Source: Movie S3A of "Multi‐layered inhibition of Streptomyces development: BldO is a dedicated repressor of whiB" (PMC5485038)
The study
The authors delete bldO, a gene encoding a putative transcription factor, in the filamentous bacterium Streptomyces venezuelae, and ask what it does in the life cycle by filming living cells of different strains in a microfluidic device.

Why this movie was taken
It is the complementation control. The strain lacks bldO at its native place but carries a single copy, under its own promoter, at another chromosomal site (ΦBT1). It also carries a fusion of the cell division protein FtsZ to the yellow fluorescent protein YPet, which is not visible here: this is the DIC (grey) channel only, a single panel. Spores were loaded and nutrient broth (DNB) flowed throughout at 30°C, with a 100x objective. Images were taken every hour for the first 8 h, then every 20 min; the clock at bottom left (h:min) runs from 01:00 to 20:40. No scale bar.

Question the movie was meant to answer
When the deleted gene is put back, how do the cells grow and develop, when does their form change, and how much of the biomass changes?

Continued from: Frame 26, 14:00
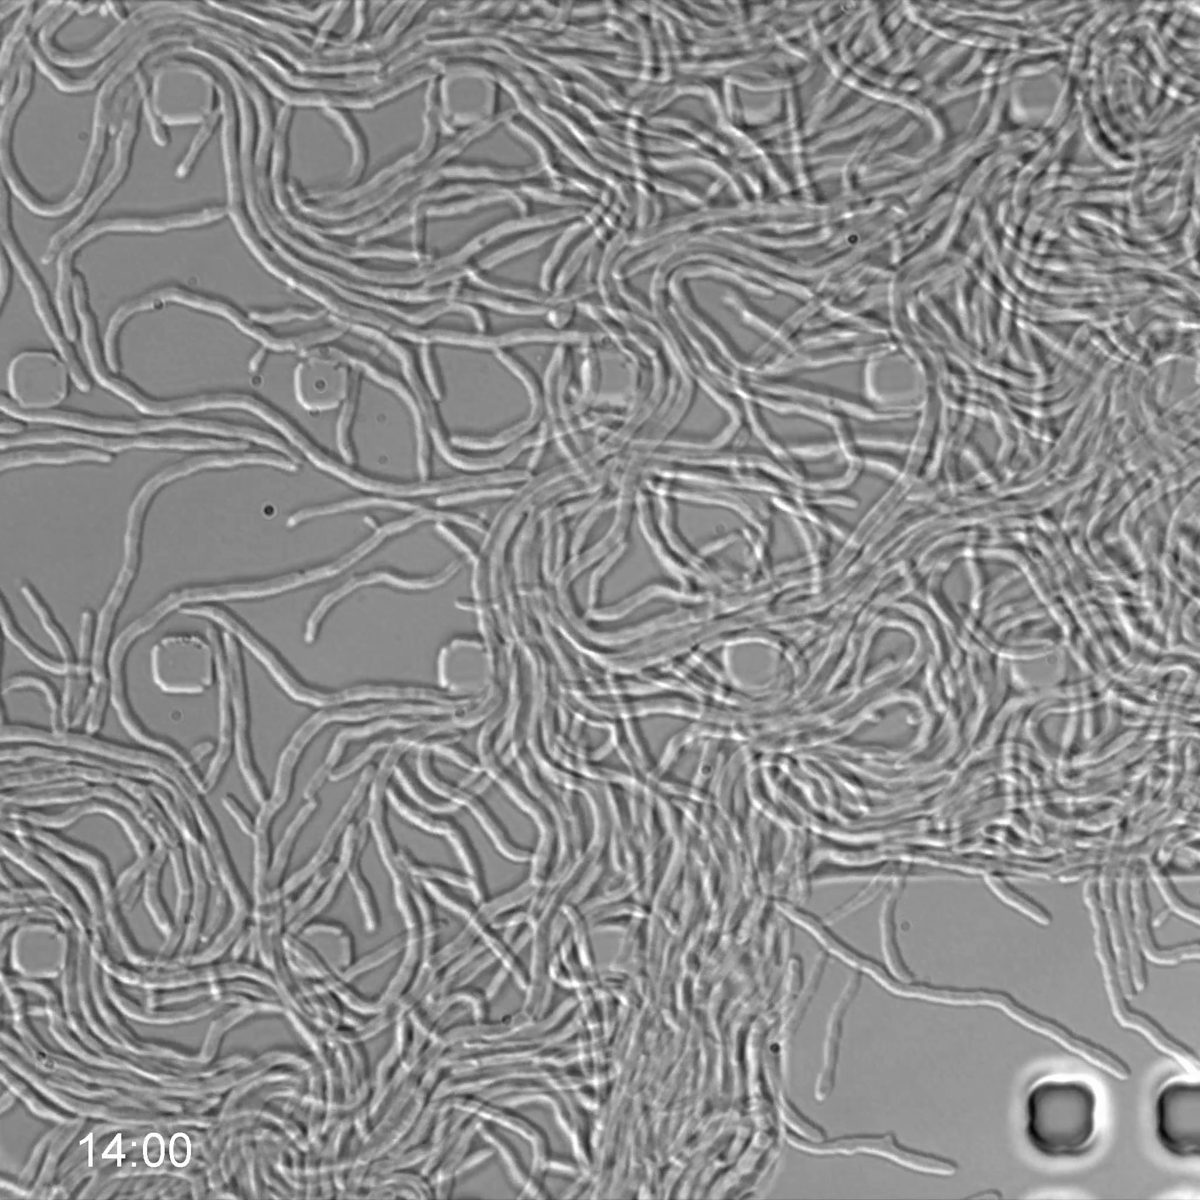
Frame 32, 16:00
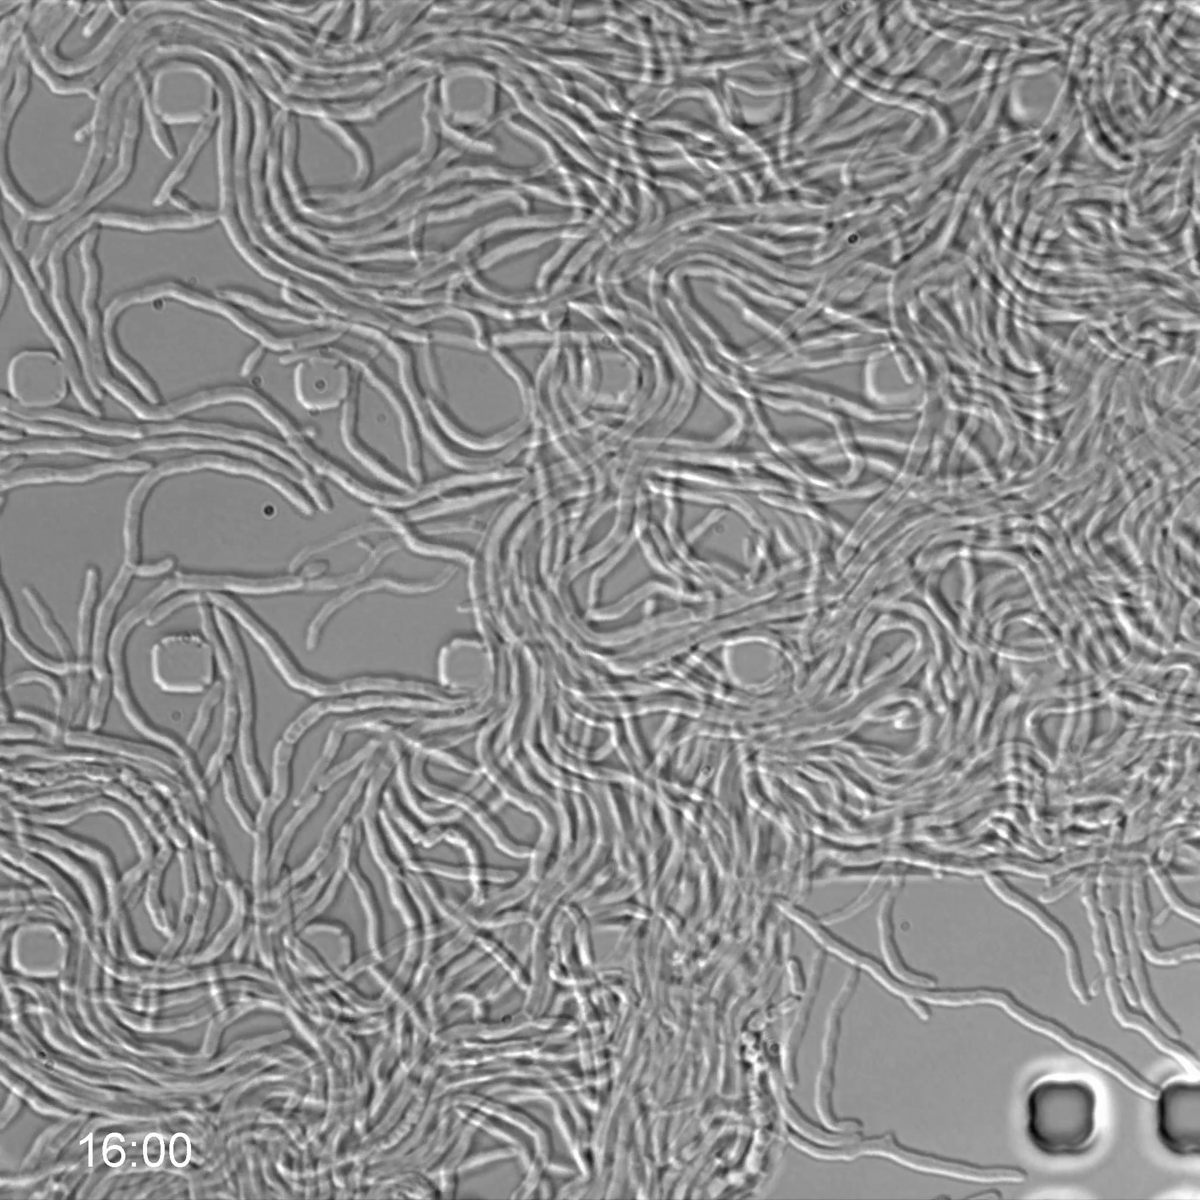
Parts of the mycelium now die while sporulation spreads elsewhere. By 15:00 one of the two stalled branches turns thin and pale, and the adjoining stretch of its parent hypha follows by 15:40. The curved branch holds its contrast until about 15:20, then fades by 16:00. Losing optical density while the outline persists fits lysis: cytoplasm and turgor go, leaving a wall ghost. The parent stays bright beyond one sharp boundary, where FtsZ-YPet had earlier marked a single ring, so a vegetative cross-wall probably contains the damage. Beside that wall a small bud appears by 15:00 and enlarges by 16:00, so the surviving compartment seems to be starting a new tip.

In the bundle below the ghosts, hyphae become beaded from about 14:40 to 15:20, and a row of short cells appears along the chamber step. Both lie where FtsZ ladders formed about three hours earlier, so this is sporulation, not fragmentation after lysis. On the step, the ladder in a long hypha is complete by about 14:40 and its tip stops by 15:00. In sporogenic hyphae, extension is known to stop as Z-rings form (PMC4852455), though here a pillar may also block the tip.

A new side branch emerges around 14:20, and most resolvable hyphae still look unsegmented in DIC.

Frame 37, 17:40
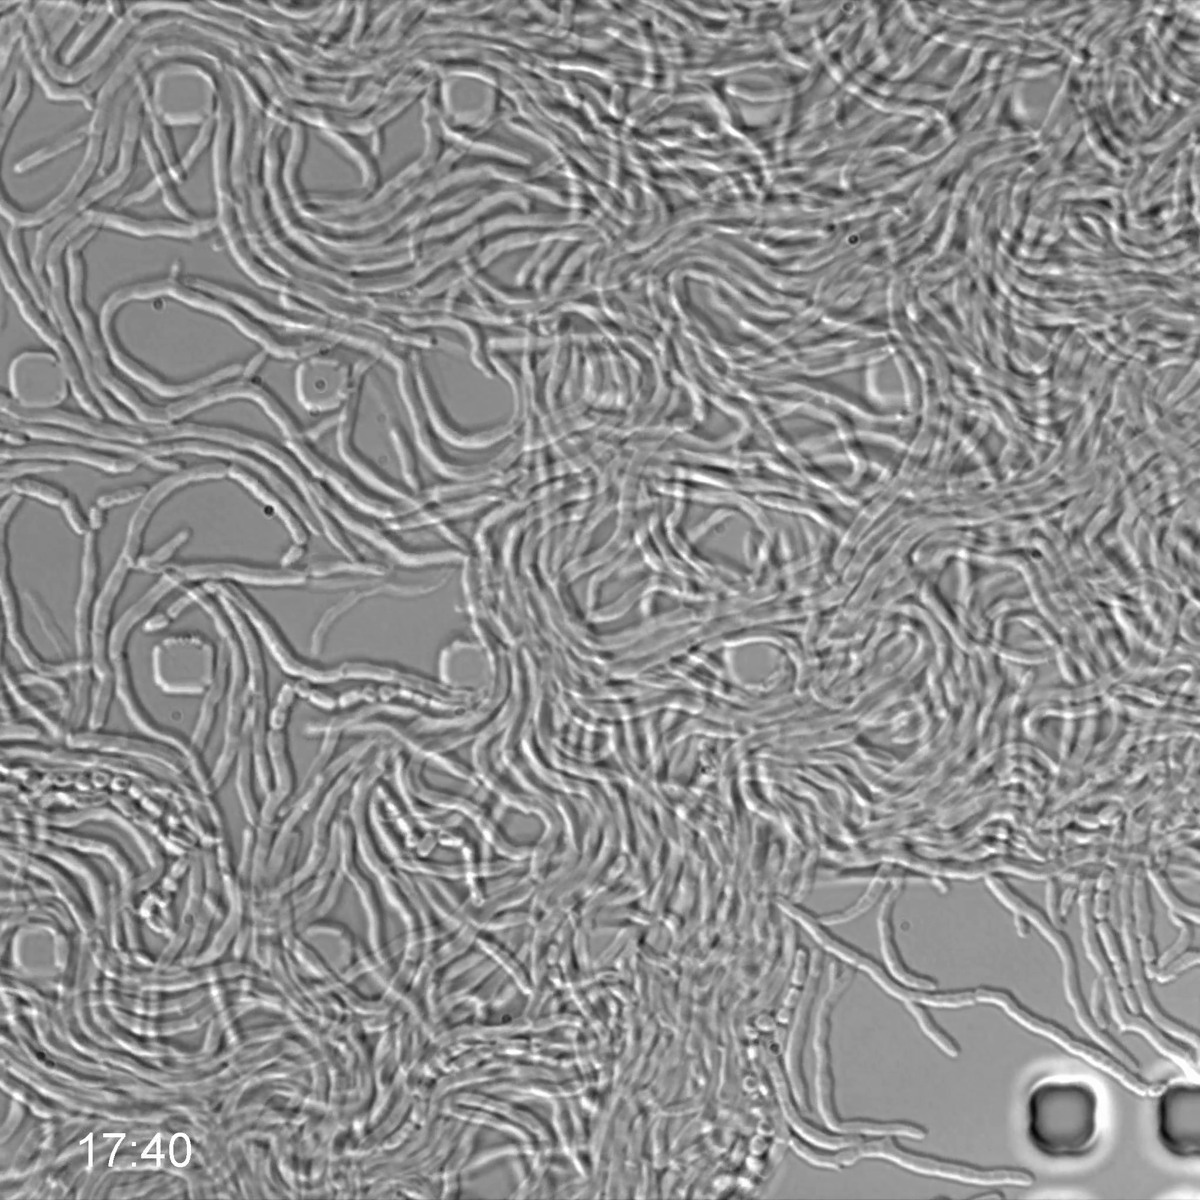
Sporulation is now plain in the cell outlines of a minority of hyphae. In the bundle below the ghosts, beaded stretches resolve into rows of rounded, high-contrast cells, and similar chains form along the chamber step. A hypha running to the neighbouring pillar shows the order of events: FtsZ-YPet ladders (Movie S3B) stood in it by 14:00, fine cross-lines divide it by 16:00, and its cells pull apart and round up between 16:40 and 17:00. Constriction and rounding therefore trail ring assembly by about three hours.

Near the founder's arm, a curved tip and a few neighbours break and kink into longer, uneven rods by 17:40. Ladders preceded the breaks there too, so these are probably prespores parting rather than random fragments.

The bud beside the ghosts becomes a tapering hypha that grows across the dead stretch, so the compartment behind the cross-wall has resumed polar growth. Several hyphae on the chamber step extend too, but one there stops by about 16:40, as a complete ladder reaches its tip, while its outline is still smooth.

Most resolvable biomass remains unsegmented. In the bldO mutant (Movie S2) most older mycelium has become spores by 12:20 on its own clock, so this patchy conversion fits restored restraint.

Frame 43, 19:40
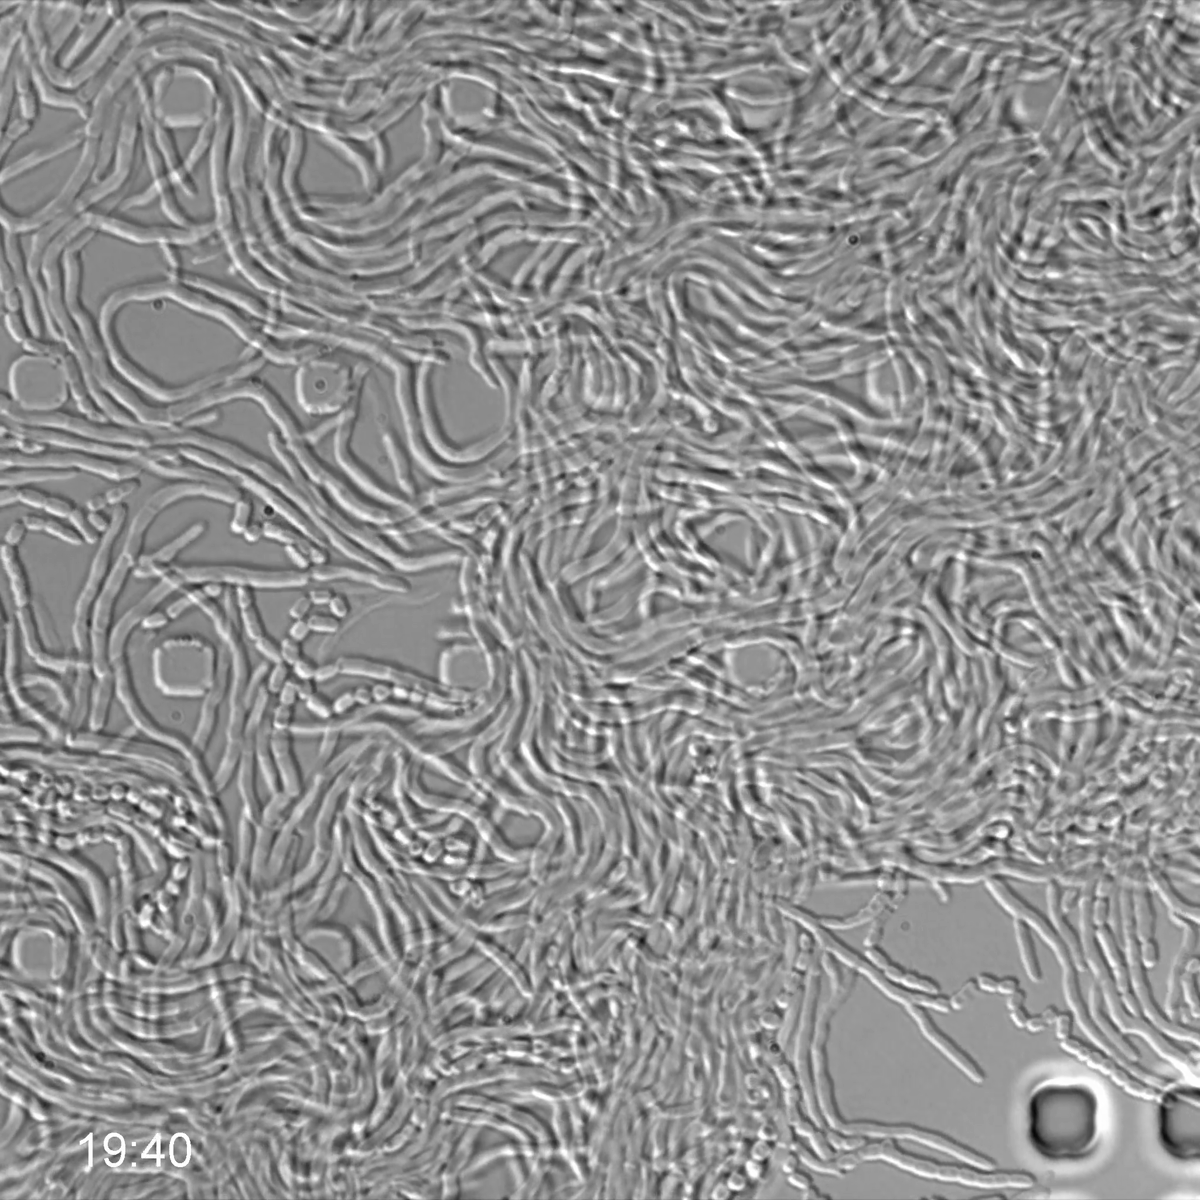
Cell separation is spreading one hypha at a time, not as a wave through the mycelium. The chain beside the neighbouring pillar, already beaded at 17:40, rounds further, as expected when spores mature after septation, and the rows in the bundle below the ghosts become fuller. On the chamber step, a long hypha that still looks nearly smooth at 18:00 has snapped into a zigzag of short cells by 18:20. Its FtsZ-YPet ladder (Movie S3B) was complete by about 14:40, so its septa had some three and a half hours to form before the cells came apart.

Near the ghosts, a hypha that also carried a ladder bends sharply at 18:00, and short rods swing out into the open space by 18:20. Such abrupt angles suggest that septa part on one side while cells stay hinged on the other, as in other actinobacteria that snap apart. The segments of the curved tip kink as well; their cells are longer and have not rounded, so maturation there is slower or less complete.

The new tip growing over the ghosts and adjacent tips on the step still advance, and most resolvable hyphae stay unsegmented, so conversion remains partial with bldO restored.

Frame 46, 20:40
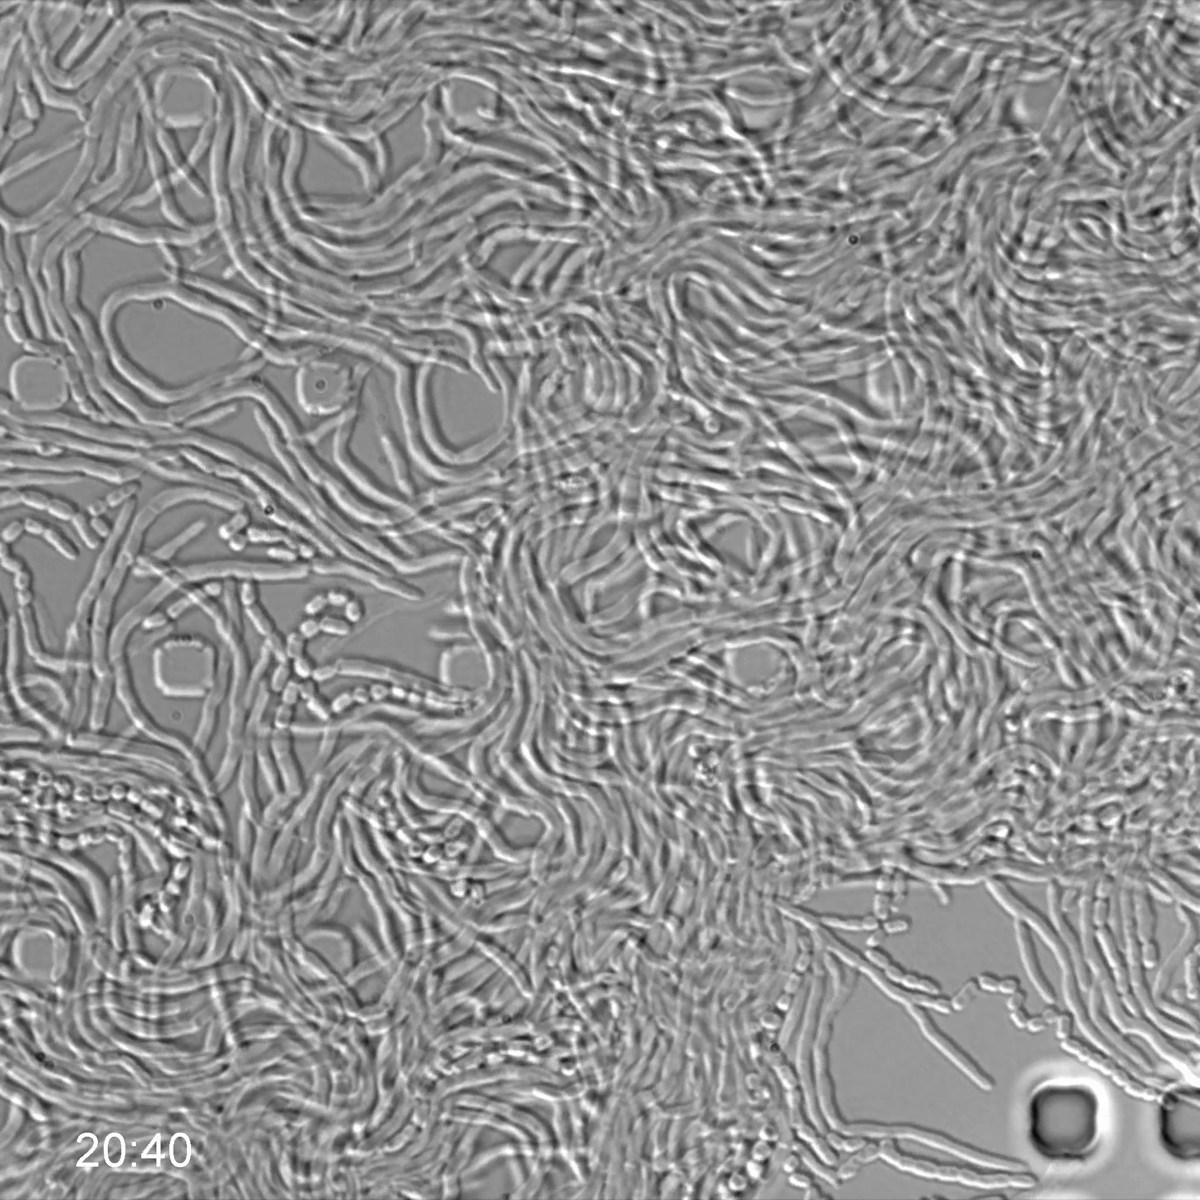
Sporulation keeps advancing hypha by hypha, mostly as maturation of segments already cut. The short rods that swung into the open space near the ghosts round into a hooked chain of plump cells by 20:40. The segments at the curved tip shift and fold together but stay rod-shaped, although they too came from a hypha with an FtsZ ladder. A hypha farther along the open space develops clearer notches, as does the step hypha whose tip had stopped with a complete ladder. Also on the step, a chain kinks and one short cell swings out sideways by 20:00, probably as a septum parts on one side.

Vegetative growth has not ended: the tip that regrew beside the cross-wall, now crossing the open space, and some tips on the step still gain a little length, so both states coexist.

At the end of the movie, most resolvable hyphae remain unsegmented. That resembles the wild type (Movie S1), which has only scattered spore chains even at 27:00, and not the bldO mutant (Movie S2), where spores fill most of the colony by 20:40. The extent of sporulation is thus back near normal, as expected if restored BldO again represses whiB; DIC cannot show that repression directly.

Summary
*Streptomyces venezuelae* spores germinate into tip-growing, branching hyphae, and some hyphae are later divided into spores by FtsZ-dependent septation. Here the founders only swelled until about 3 h, and the first germ tubes appeared by 4 h; at least one cell of a founding chain never germinated while visible. Side branches were present by 7 h. They multiplied the growing tips, and hyphae entering from outside the view added to a mycelium that was dense by 14:00. Crowding turned, blocked and bundled individual hyphae. The FtsZ-YPet channel of the same field (Movie S3B) shows sporulation ladders from 11:40 to 12:20. Beading followed in DIC from about 14:40, and spore chains were plain by 17:00 to 17:40. Separation then spread hypha by hypha, with kinking and rounding through 20:40, while some neighbouring tips still lengthened. Meanwhile two branches beside the founder's arm stopped by about 12:00 and faded to wall ghosts between 15:00 and 16:00, probably by lysis; a new tip then grew from beside the cross-wall that bounded the damage. In other work, BldO represses only *whiB* (PMC6428758), which delays the switch. The movie fits that model but shows no *whiB* repression.

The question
With *bldO* restored, cells germinate, branch and form an extensive vegetative mycelium before changing form. Hyphae are smooth at 09:40; spore-like chains are clear at 17:40 and more numerous at 20:40, when most resolvable hyphae remain unsegmented. Form thus changes late in DIC, about three hours after FtsZ ladders appear, and only a minority of the biomass changes. The wild type (Movie S1) is similar, with ladders from about 14:00 and scattered spore chains at 27:00, whereas in the *bldO* mutant (Movie S2) ladders fill most of the mycelium by about 09:00 and spores fill most of the colony. The movie therefore answers extent well. Timing is weaker: mutant spores germinated within the first hour of their clock, against about 4 h here, so much of the lead in clock time comes from germination. Each strain is one field, overlap hides dense regions, and filming ends while conversion continues.

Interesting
First, two branches stopped without forming ladders, lost diffuse FtsZ-YPet by about 13:40 and faded in DIC about two hours later. Beyond a cross-wall the same hypha survived and grew a new tip over the ghost. I am fairly sure of lysis and regrowth, not of what killed the compartments. Membrane-potential and viability dyes would test it.

Second, on the chamber step a hypha nearly smooth at 18:00 was a zigzag of short cells by 18:20, three and a half hours after its FtsZ ladder was complete. Septa may part on one side first, leaving a hinge. The sudden kinking is clear, the mechanism a guess. Faster imaging with a cell-wall label, or electron microscopy, would test it.

Third, sporulating and extending hyphae lay side by side under the same flow. Compartments may differ in regulator levels, age or local nutrients. The coexistence is certain, the cause unknown. A *whiB* reporter alongside FtsZ-YPet, filmed at different flow rates, could separate these.

